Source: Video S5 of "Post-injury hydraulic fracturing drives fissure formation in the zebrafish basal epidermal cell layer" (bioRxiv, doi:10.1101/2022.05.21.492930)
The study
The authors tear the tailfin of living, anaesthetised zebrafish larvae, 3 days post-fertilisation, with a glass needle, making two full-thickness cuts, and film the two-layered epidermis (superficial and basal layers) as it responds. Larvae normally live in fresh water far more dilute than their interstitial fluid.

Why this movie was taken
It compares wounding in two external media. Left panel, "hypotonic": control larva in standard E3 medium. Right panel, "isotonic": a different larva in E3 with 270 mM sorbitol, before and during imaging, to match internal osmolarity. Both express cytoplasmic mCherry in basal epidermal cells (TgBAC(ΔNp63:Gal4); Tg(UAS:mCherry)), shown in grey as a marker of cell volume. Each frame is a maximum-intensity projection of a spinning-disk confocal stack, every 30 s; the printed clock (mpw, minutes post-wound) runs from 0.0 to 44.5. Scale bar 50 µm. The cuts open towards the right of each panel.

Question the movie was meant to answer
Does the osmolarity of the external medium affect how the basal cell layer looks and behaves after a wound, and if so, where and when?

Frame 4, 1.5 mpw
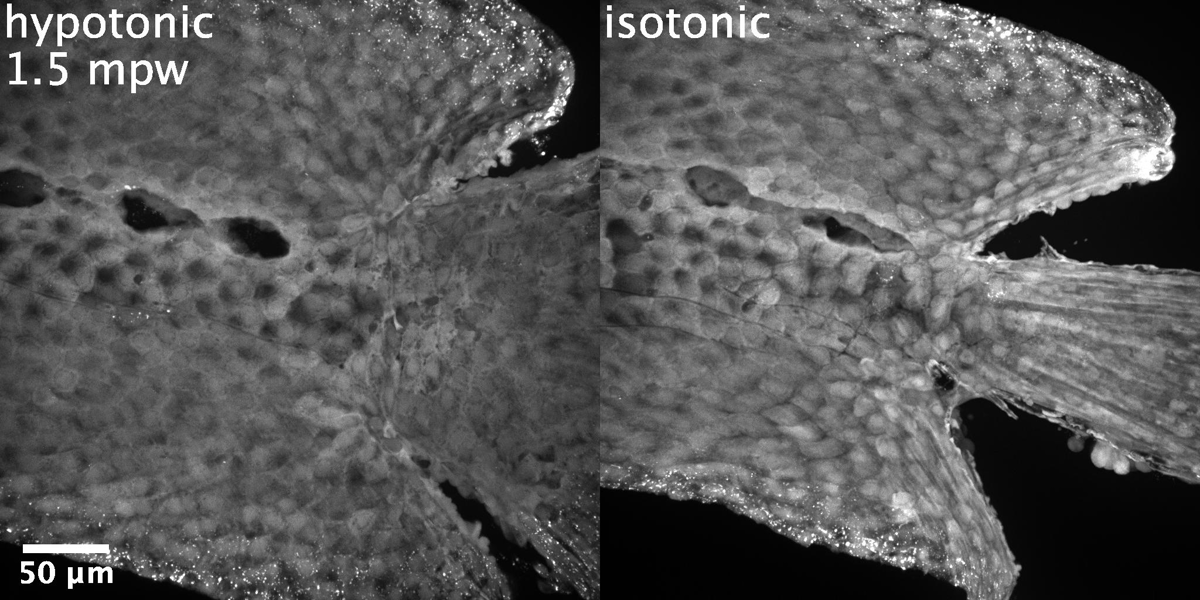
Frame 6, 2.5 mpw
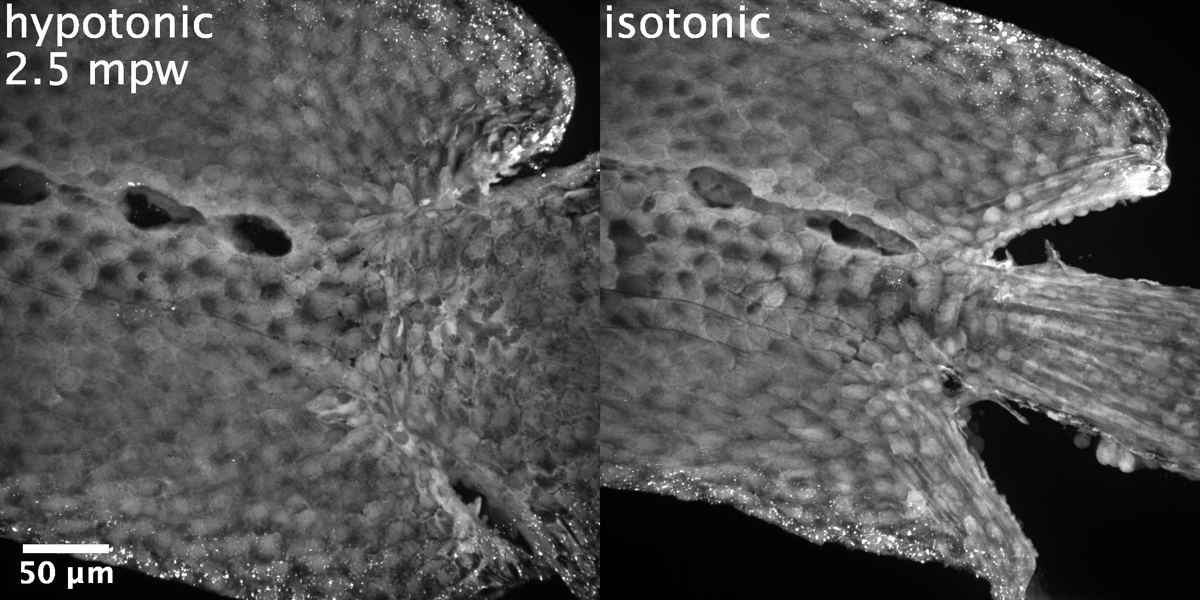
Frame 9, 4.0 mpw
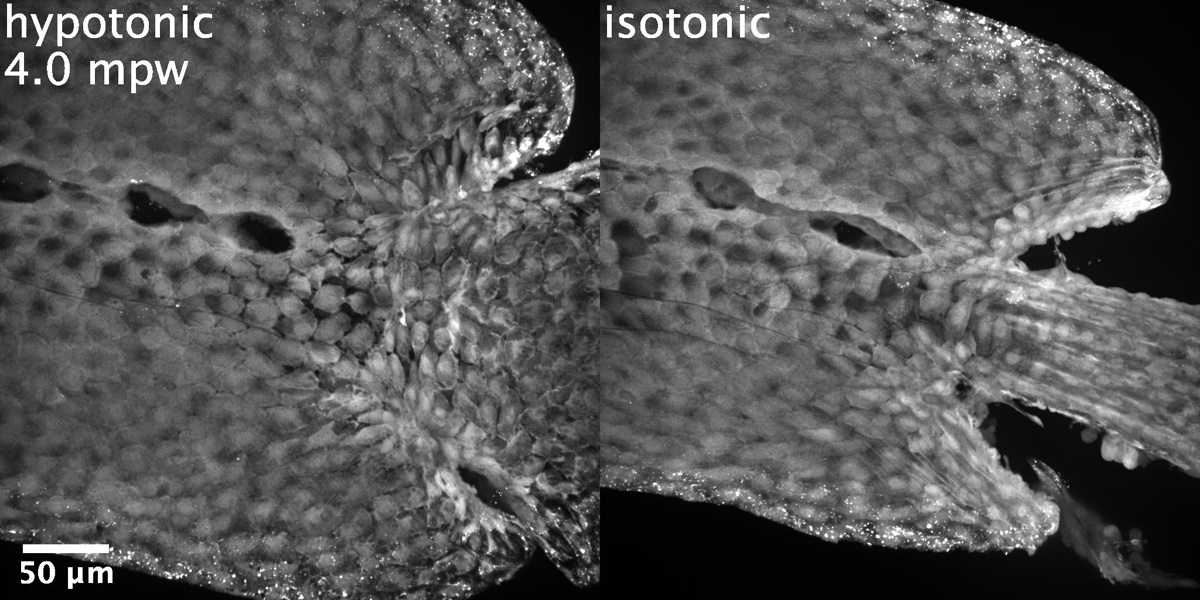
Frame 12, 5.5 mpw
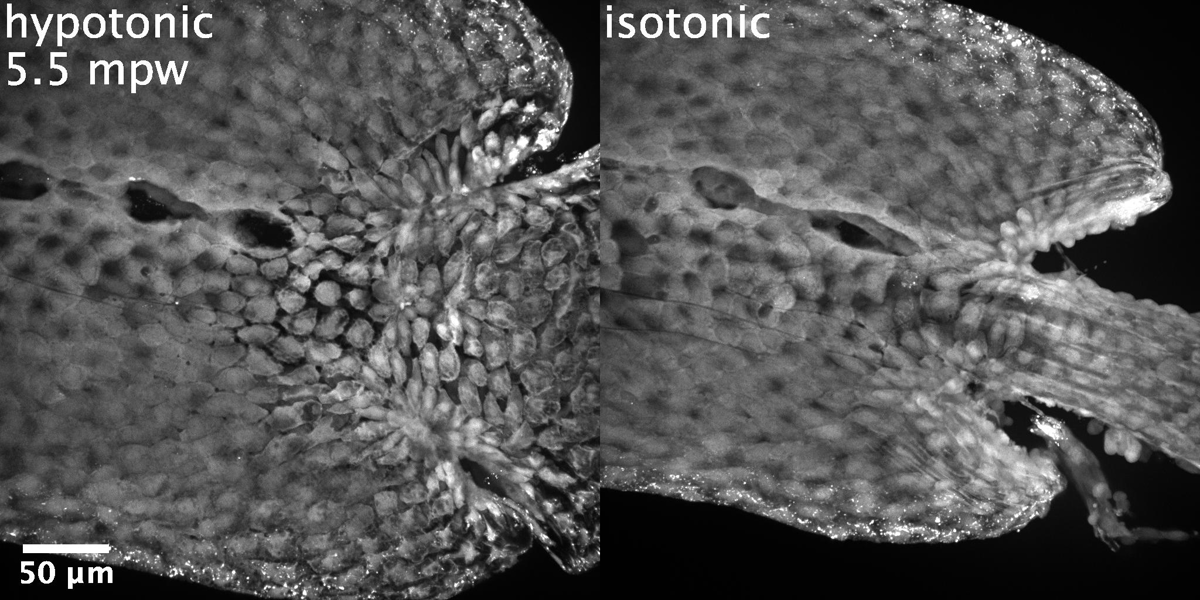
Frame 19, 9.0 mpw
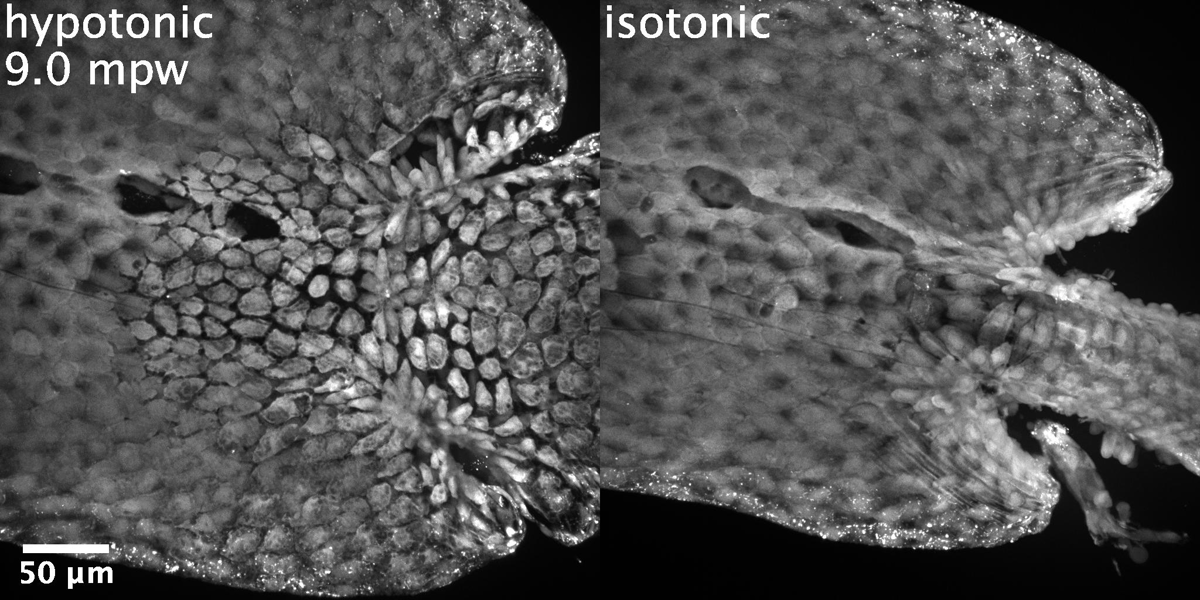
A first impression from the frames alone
A travelling, reversible loss of basal cell contacts appears in E3 and not in sorbitol. Frames show dark gaps opening around individual basal cells beside the wound by 2.5 mpw, then row after row deeper along the midline. Each row goes from fine outlines toward islands and later re-closes in place. The sorbitol larva tears, bends and shortens without any such front. A healthy epithelium that comes apart and rejoins within about 20 min is not the usual picture of a cohesive sheet closing a wound. Inference: water entering at the breach is needed, perhaps with cell contraction. One larva per condition, with different tear geometry.

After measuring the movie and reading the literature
Water-driven gaps spread through wounded fish skin
After a tail-fin tear in fresh water, gaps open between the deeper skin cells and spread forward from the wound, but no such spread is seen when the bath matches the body's osmolarity; this is the source paper's main result, and the cells stay tethered rather than coming fully apart.

When a larval zebrafish fin is torn in ordinary E3 medium, dark seams open around basal cells beside the wound, and the opened region advances forward. In the one E3 larva here, onset moved from 3 to 13 min over about 217 µm in 20 of 20 distance bins, at 19-23 µm/min by the paper's own half-maximum rule. Fixed thresholds gave 16-17 or, when weak far bins drop out, 4-8 µm/min, so the number depends on method. The one sorbitol larva showed no ordered front: at most 1 of 15 bins beyond 30 µm crossed, against 17 of 17 in E3.

Three points go against the first reader. The seams mostly do not close by 20 min: only 6 of the 15 early-peaking bins had lost half their rise by then, and 12 of 15 by 44.5 min. The paper shows them at three hours after a laser wound. Second, 'loss of contacts' is too strong, because cytoplasmic mCherry only shows withdrawn cytoplasm; basal E-cadherin outlines persist in Video S2 and tethers and a desmosome-like plaque are seen by electron microscopy. Third, sorbitol does not give a wholly seamless layer here. Local clefts at the tongue base rose to about a quarter of the E3 peak at 15 min, then vanished, without travelling.

Cause cannot be settled by two larvae with unlike cuts. The paper supplies the count: 30 of 30 hypotonic and 0 of 11 isotonic larvae fissured. Dextran from outside fills the seams in a live larva. But dextran also entered 12 of 12 isotonic larvae by 3 min, so entry alone is not enough; a larger amount or pressure is inferred and was not measured. With myosin II blocked, seams stay within about 83 µm in the one larva shown, so contraction helps the front travel but is not strictly needed to open gaps. Which cells contract is left open.

The travelling front recurs in both other wide-field uninhibited larvae (S1, S6 vehicle).

All of this is the source paper's headline, in its title, Figures 1-5 and Video S5, and Figure 5A,B uses these very larvae. Nothing in the main finding is new. Two minor notes: the clock starts 1-2 min after the wound, and the S5 and S6 left panels, described as the same larva, are different.

Verdict: real, overstated by the first reader in reversibility and contact loss, and already fully reported.

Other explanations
1. Projection, focus or bleaching artefact. For: a maximum projection adds far-side signal. Against: ordered front in 20/20 bins, same measure flat in the sorbitol panel's quiet boxes, surface projections S1 and S2, EM. <2%.
2. Different tear geometry, not osmolarity. For: the sorbitol tongue is longer and narrower. Against: 0/11 vs 30/30 larvae; similar sealing by dextran in both media. ~3%. Geometry or bending may explain the local sorbitol clefts (inference).
3. Sorbitol blunts the wound response in general. For: isosmotic media reduce cell speed. Against: substantial migration remains and this larva still shortens and bends. Contributor at most, ~5%.
4. Basal-cell contraction pulls cells apart. For: cells near the wound round up and brighten (80th percentile at x=360, 92 to 159 in E3); blebbistatin limits the spread. Against: does not alone explain dextran filling or the sorbitol block; projection brightness mixes thickness and concentration. Possible contributor, not resolved.
5. Complete dissociation of neighbours. Contradicted. <3%.

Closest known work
Nearest: the source preprint itself (10.1101/2022.05.21.492930; opened): same phenomenon, same larvae, same conclusion. Nothing in the main finding is left as new. What is left is small: the transient, non-travelling clefts in the one sorbitol larva, and the mismatched S5/S6 legend. A journal version (Kennard et al. 2023, Curr. Biol.) is cited in PMC10656516; not opened.
- PMC7721437 (opened in part), Kennard & Theriot 2020: same tissue, wound and sorbitol medium. Basal cells swell ~50% within 90 s in hyposmotic medium and shrink over 15 min, with little swelling in isosmotic media. Passages read describe no fissures.
- PMC10656516 (opened in part): osmotic shock opens microlumens between adhered lipid membranes. Related physics; no wound or tissue front.
- Casares 2015 and Dumortier 2019: known only through a check's references; not opened.

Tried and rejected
- Fixed-threshold speeds: 16-17 µm/min at low thresholds, 4-8 at higher ones. Replaced as headline by the paper's half-maximum rule (19-23); all are reported. Fixed-threshold speeds for S1 and S6 vehicle scattered (3-10 µm/min) and are not relied on.
- Dorsal and upper bands gave 6-8 µm/min at a fixed threshold and ventral 14.5, so I do not claim one uniform speed across the fin.
- Bulk brightness: rises near the wound, flat far away; not usable as volume.
- Earlier wording that the sorbitol clefts are stationary and persistent: measured, they are transient.
- Literature searches found no independent report of epidermal fissuring in the open set.

